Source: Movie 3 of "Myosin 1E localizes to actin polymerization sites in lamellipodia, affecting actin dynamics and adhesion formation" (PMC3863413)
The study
The authors express fluorescently tagged Myosin 1 proteins in cultured cells, mainly RPTPα+/+ mouse embryonic fibroblasts, and film them spreading on fibronectin-coated glass. Myosin 1E is a long-tailed, single-headed, membrane-binding motor that moves towards the barbed ends of actin filaments. They ask where it goes in lamellipodia and what it does there.

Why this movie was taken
It is one of a set in which Myosin 1E is filmed together with another protein linked to adhesion or actin polymerization. Here the cell co-expresses mApple-Myosin 1E (red) and EGFP-β3-integrin (green), an adhesion receptor for the matrix; no mutant or drug is used. Three panels show the same field of a spreading lamellipodium: Myo1E (left), Integrin beta3 (middle), merged (right). Imaging is by TIRF, which shows only the layer close to the glass. Frames are 2 s apart; the printed clock runs from 0 to 342 s. Scale bar 5 µm.

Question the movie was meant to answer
Where are Myosin 1E and β3-integrin in a spreading lamellipodium, and how do their positions and intensities compare over time?

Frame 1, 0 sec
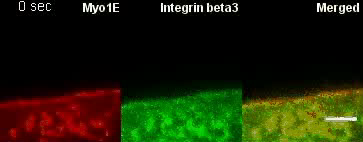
The fibroblast spreads by pushing a thin lamellipodium over fibronectin. Actin filaments polymerize with their barbed ends against the tip membrane, which drives the membrane forward and the network rearward. Integrins, β3 among them, bind fibronectin through the membrane, and once clustered and coupled to actin they let the cell turn polymerization into advance. Myosin 1E can bind membrane through its tail and walk toward barbed ends, so it could gather at the tip and perhaps carry or tether cargo there. Filming it with β3-integrin asks whether the two share the edge, and whether one arrives before the other as the edge moves.

At the start, Myosin 1E is already concentrated in a narrow, nearly continuous line along the cell margin, as expected if it sits where barbed ends meet membrane. β3-integrin reaches the same margin but forms no comparable line; it is spread through the ventral membrane, with brighter patches several micrometres behind. Myosin 1E also has patches in that inner zone, and the merge shows overlap there while Myosin 1E dominates the rim. The integrin patches may be adhesions, but in TIRF membrane lying closer to the glass would also brighten both signals. One frame cannot show whether the edge is advancing.

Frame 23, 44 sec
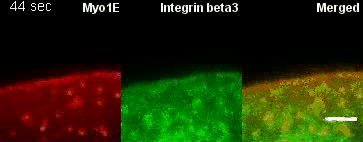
The fibroblast is now clearly spreading: the lamellipodium advances about 2.5-3 µm in 44 s, or roughly 60-70 nm/s, without visible retraction. Polymerization at the tip is therefore outpacing rearward flow, and Myosin 1E keeps its narrow line at the margin throughout, about 30-50% brighter than the membrane just behind it. Staying with a moving tip suggests continual binding there, probably through membrane attachment and movement toward barbed ends, though localization alone cannot separate the two.

β3-integrin fills the newly covered membrane and forms a faint rim of its own, about 10-20% above the membrane behind it for most of this advance, so a little integrin travels with the tip while Myosin 1E dominates the merge there. Behind the edge, one patch containing both proteins stays nearly fixed over the glass while the margin moves away from it, as a matrix-anchored adhesion or a persistent close contact would. Other broad Myosin 1E patches shrink or fade, and smaller spots appear nearer the edge. This turnover could reflect changing recruitment or membrane height in TIRF.

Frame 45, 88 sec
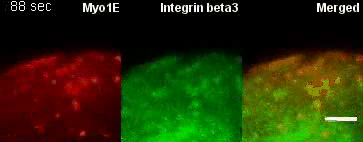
The fibroblast keeps spreading, its margin gaining about 2.8-3.5 µm, fastest at the centre (near 80 nm/s) and about 65 nm/s on either side, so net polymerization still drives protrusion. Myosin 1E rides the tip as a thin line until about 74 s. By 80-88 s the line breaks up in the middle, leaving a bright segment on one side and a second, diffuse streak 1-2 µm behind the edge. The actin-membrane interface there has probably changed: the tip may be lifting or ruffling, which dims it in TIRF, or Myosin 1E may be releasing from it. β3-integrin has lost its earlier faint rim and now grades smoothly up to the tip.

Behind the edge, the Myosin 1E patches nearly fixed over the glass gain a new spot on their forward side and widen into an irregular cluster. β3-integrin overlaps it, consistent with a growing adhesion or close-contact zone, though which protein arrives first is unresolved. Several older, deeper patches fade in both proteins, so these associations appear transient.

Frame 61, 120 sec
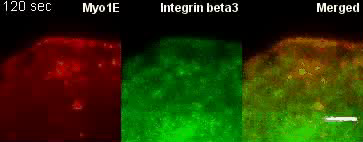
The fibroblast rebuilds its Myosin 1E tip line while still spreading. At 94-98 s the gap persists as a dark notch in both proteins, favouring local lifting or incomplete glass contact over selective Myosin 1E loss. A thin line then reappears ahead of the notch by 104 s and spans most of the front by 120 s. The central margin gains about 2.8 µm in 32 s, near 87 nm/s, against 50-60 nm/s on either side. Part of that central gain is abrupt: where the notch lay, the visible edge jumps forward more than 1 µm between 98 and 104 s, so resumed contact with the glass of a tip that had kept advancing probably restores the line.

The streak that lay behind the broken edge stays nearly fixed over the glass, becomes a compact patch and is now 4-5 µm behind the tip. β3-integrin brightens there too, as in a new adhesion or close contact left by the advancing edge. The older cluster behind it largely fades, though one deeper double-positive spot persists. β3-integrin also shows a faint margin line at 110-120 s, much weaker than Myosin 1E's and not clearly preceding it. Bleed-through is an unlikely source, since the companion movie of Myosin 1E with paxillin shows a comparable Myosin 1E rim without any paxillin line.

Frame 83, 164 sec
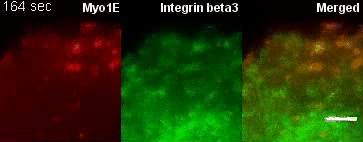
The fibroblast's tip line goes through a second cycle of advance and breakup, this time out of step along the edge. The middle of the front nearly stalls after 120 s (about 20 nm/s), and the Myosin 1E line breaks there by 134 s. The shoulder beside it keeps its bright line and advances about 1.8 µm at roughly 70 nm/s until about 146 s. By 150 s that line is also largely replaced by a diffuse margin, and by 162 s the visible edge of the shoulder has drawn back, by about 1 µm in Myosin 1E but only about 0.5 µm in β3-integrin. The tip has probably lifted, ruffled or briefly retracted; TIRF cannot separate these.

As in the first breakup, a compact Myosin 1E spot appears just behind the gap, here by 142 s, and stays nearly fixed over the glass. β3-integrin, faintly raised there beforehand, brightens with it at about 140 s, with no clear lead, consistent with a new adhesion or close contact. In other spreading fibroblasts, the edge cycles through protrusions and retractions of about 1 µm lasting tens of seconds each, and myosin light chain kinase inhibition stops them (PMC4167701); something similar is possible here.

The older cluster narrows and the deepest double-positive spot fades. By 164 s a Myosin 1E patch extends ahead of the break with little β3-integrin, suggesting that renewed tip contact need not begin with integrin enrichment.

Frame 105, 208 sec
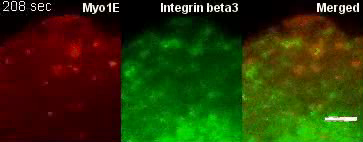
The fibroblast re-establishes a spreading edge in pieces, and the two proteins now separate more clearly. From 164 to about 186 s the front stays ragged, with short Myosin 1E segments appearing ahead of the main integrin-bright area, first on one flank. There β3-integrin follows within about 20 s as an oblique streak beneath the Myosin 1E patch. Around 178 s β3-integrin also condenses into a patch just behind the uneven margin, lengthens roughly parallel to it and stays nearly fixed over the glass. Myosin 1E shows no matching enrichment, so closer membrane alone is unlikely to explain the patch; a nascent adhesion probably formed while the edge was hesitating. Myosin 1E is also dimmer over the whole ventral membrane in this period while β3-integrin is not, so its weak tip signal is partly a general loss from the TIRF layer or a change in that channel.

At 194-200 s a short Myosin 1E streak appears about 3-4 µm ahead of that patch, where β3-integrin is at most faint. By 208 s a continuous lobe fills behind it, rimmed by Myosin 1E, with dimmer integrin following. This suggests Myosin 1E marks renewed tip contact before integrin clusters there, though a lifted lamellipodium settling onto the glass would also make the lobe appear abruptly. One double-positive spot persists, while the deeper Myosin 1E patch weakens and breaks up.

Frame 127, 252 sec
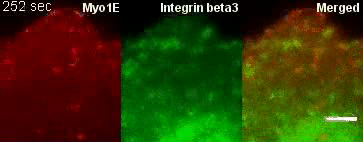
The fibroblast now channels its spreading into the new lobe, while the neighbouring margin on both sides nearly stalls. The lobe's front gains only about 1 µm in 44 s, roughly 25 nm/s, so polymerization outpaces rearward flow by less than before, or more of the push is being lost to flow. Myosin 1E forms short tip segments at 216-222 s, then a line along the lobe's flank that is clearest at 238-244 s and breaks into patches by 252 s, perhaps the start of another lift or ruffle.

β3-integrin stays dim inside the lobe. Its patch at the former hesitation line remains fixed and bright without a comparable Myosin 1E increase, and a second integrin spot strengthens near the opposite flank. This supports adhesions assembling where the edge paused, with the lobe extending beyond them. The older double-positive spot loses integrin more visibly than Myosin 1E, which thins into a streak, so the two need not disassemble together.

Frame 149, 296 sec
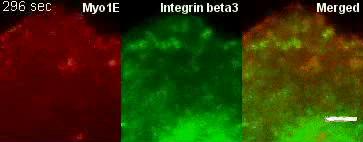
The fibroblast consolidates adhesion along the line where its edge earlier hesitated while the lobe widens rather than lengthens. One flank creeps forward about 1 µm, near 25 nm/s, its crest barely moves, and the opposite flank bulges and falls back without net gain. The β3-integrin patch at the former hesitation line becomes a row of discrete spots reaching toward the advancing flank, most evident from 266-274 s and brighter by 296 s. The row stays fixed over the glass, and the spot near the opposite flank brightens and lengthens obliquely, as an adhesion elongating under actin tension might. Fainter integrin spots emerge gradually inside the lobe and are distinct by 288-296 s, more than a minute after Myosin 1E covered that area, again favouring integrin clustering behind an already advanced tip.

Myosin 1E re-forms a tip line at 260-266 s, which then becomes diffuse at the crest while segments persist on the advancing flank. The older thin Myosin 1E streak fades, and a new cluster grows nearby from 266 s, about 3 µm behind the integrin row, where β3-integrin stays dim. Because each protein brightens without the other, membrane height alone cannot explain these patches; Myosin 1E here probably marks actin-membrane sites other than β3 adhesions. In the companion movie of Myosin 1E with Lifeact, such inner spots coincide with actin-rich ones.

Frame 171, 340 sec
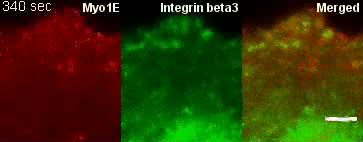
The fibroblast's lobe stops advancing and narrows on one side. That flank gains roughly another 0.5-1 µm until about 312 s, then withdraws about 0.6-1.4 µm as traced by Myosin 1E, less as traced by β3-integrin, ending still 2-3 µm ahead of the integrin row. The opposite flank bulges by about 0.5 µm and returns, with no net withdrawal around its bright integrin spot. Rearward flow or contraction now probably exceeds polymerization on the retreating side, although lifting off the glass would look similar in TIRF.

Myosin 1E still lines that flank at 296-304 s, then loses the rim as advance ends and the edge withdraws, so its tip line again accompanies protrusion rather than marking every margin.

β3-integrin behaves differently: its row stays fixed as two segments with a dimmer gap between them, while spots inside the lobe keep brightening, most clearly from about 318 s, and some lengthen toward the front. Adhesions assembling behind a paused tip, perhaps under rising tension, would explain this and could resist further withdrawal. The deeper Myosin 1E cluster dims and fragments without integrin replacing it, again indicating a transient site separate from β3 adhesions.

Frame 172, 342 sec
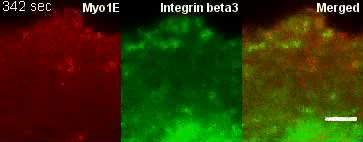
The fibroblast shows no resolvable change in these last 2 s. Even at its earlier 60-80 nm/s the edge would move only about 0.15 µm, so this interval cannot tell a paused tip from a slow one. The β3-integrin row and lobe spots hold their places, as matrix-anchored adhesions would, while Myosin 1E still lacks a continuous tip line. Its deeper cluster remains, dimmer than before but not gone, and its small brightness changes are within flicker.

Over the whole movie, Myosin 1E lines the tip mainly while the edge advances and becomes broken or diffuse when it stalls, lifts or withdraws. β3-integrin has only a faint rim during the early advance and instead clusters behind the edge, most clearly where advance hesitated. Inner patches of the two proteins overlap strongly at first (correlation about 0.8 in the first 40 s), and one shared spot lasts about 100 s, but overlap falls to about 0.3 by the end as separate clusters form. Myosin 1E therefore probably follows the protruding actin-membrane interface and shares inner sites with β3-integrin early in spreading, but does not stay with the later adhesions. Whether it drives protrusion or delivers anything there cannot be judged without perturbing it.

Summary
The fibroblast spreads when actin polymerization at the lamellipodial tip outpaces rearward flow, while integrins anchor the membrane behind it to fibronectin. From 0 to about 74 s, the edge advances at 60-80 nm/s with Myosin 1E in a thin line at its tip. The line breaks at 80-98 s and re-forms by 104-120 s as the centre catches up at nearly 90 nm/s. It breaks again from 134 s, first where the front has stalled; the shoulder advances until about 146 s, then draws back by up to 1 µm. From about 178 s, β3-integrin condenses behind the hesitating margin. A Myosin 1E-rimmed lobe appears beyond it by 208 s and gains about 1 µm at 25 nm/s, then mainly widens along one flank. By 296 s, the integrin patch has become a row of spots fixed over the glass, and fainter spots appear inside the lobe. After about 312 s that flank withdraws about 1 µm. Its Myosin 1E rim is lost, while integrin clusters persist or brighten. Rearward flow or contraction probably now exceeds polymerization there, although lifting would look similar.

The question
The movie largely answers where the two proteins are. Myosin 1E concentrates at the protruding tip, 30-50% above the membrane behind it early on, and in transient inner patches. β3-integrin has only a faint rim of 10-20% during the first 40 s and is otherwise diffuse nearly to the margin, clustering behind it. Inner patches overlap strongly at first (correlation about 0.8 in the first 40 s), then diverge (about 0.3 after 280 s): Myosin 1E falls at the stalled edge while integrin clusters persist. In the lobe, Myosin 1E precedes distinct integrin spots by more than a minute, but elsewhere neither clearly leads. Intensity comparison is limited by TIRF height and by a drop of roughly a quarter in Myosin 1E across the ventral membrane from about 146 to 194 s, which later recovers and so is not simple bleaching. Bleed-through is unlikely to make the integrin rim, because paxillin shows none beside a comparable Myosin 1E rim. One cell cannot establish Myosin 1E's function.

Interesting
The fibroblast's Myosin 1E line breaks up twice, about a minute apart, and each time leaves a compact double-positive spot behind the gap. This could be a lift-and-reattach or contraction cycle that seeds contacts. I am moderately sure of the repetition but not of the mechanism. Interference reflection with a membrane marker and paxillin would test it, as would myosin II inhibition.

β3-integrin forms its row where the edge hesitated, and the lobe then grows beyond it. In the companion paxillin movie, paxillin likewise builds behind the edge as the Myosin 1E line disappears. Pausing may allow adhesions to mature, as reported for β3-integrin adhesions of filopodia met by a paused lamellipodium (PMC4167701); but new adhesions can also slow the actin flow and form during advance as well as retraction (PMC2535565), so cause could run either way. Briefly stopping protrusion with local, reversible Arp2/3 inhibition while filming integrin would test it.

Myosin 1E builds a cluster about 3 µm behind the row from 266 s, where integrin stays dim. Myosin 1E acts in clathrin-mediated endocytosis, but stays at single sites only about 8 s on average in stem cells (PMC12956820). This cluster covers about 2 µm² for over a minute, so it is more likely another actin-rich membrane site or a group of endocytic sites. I am confident of the separation but unsure of its identity; clathrin, dynamin and F-actin co-imaging would distinguish these.

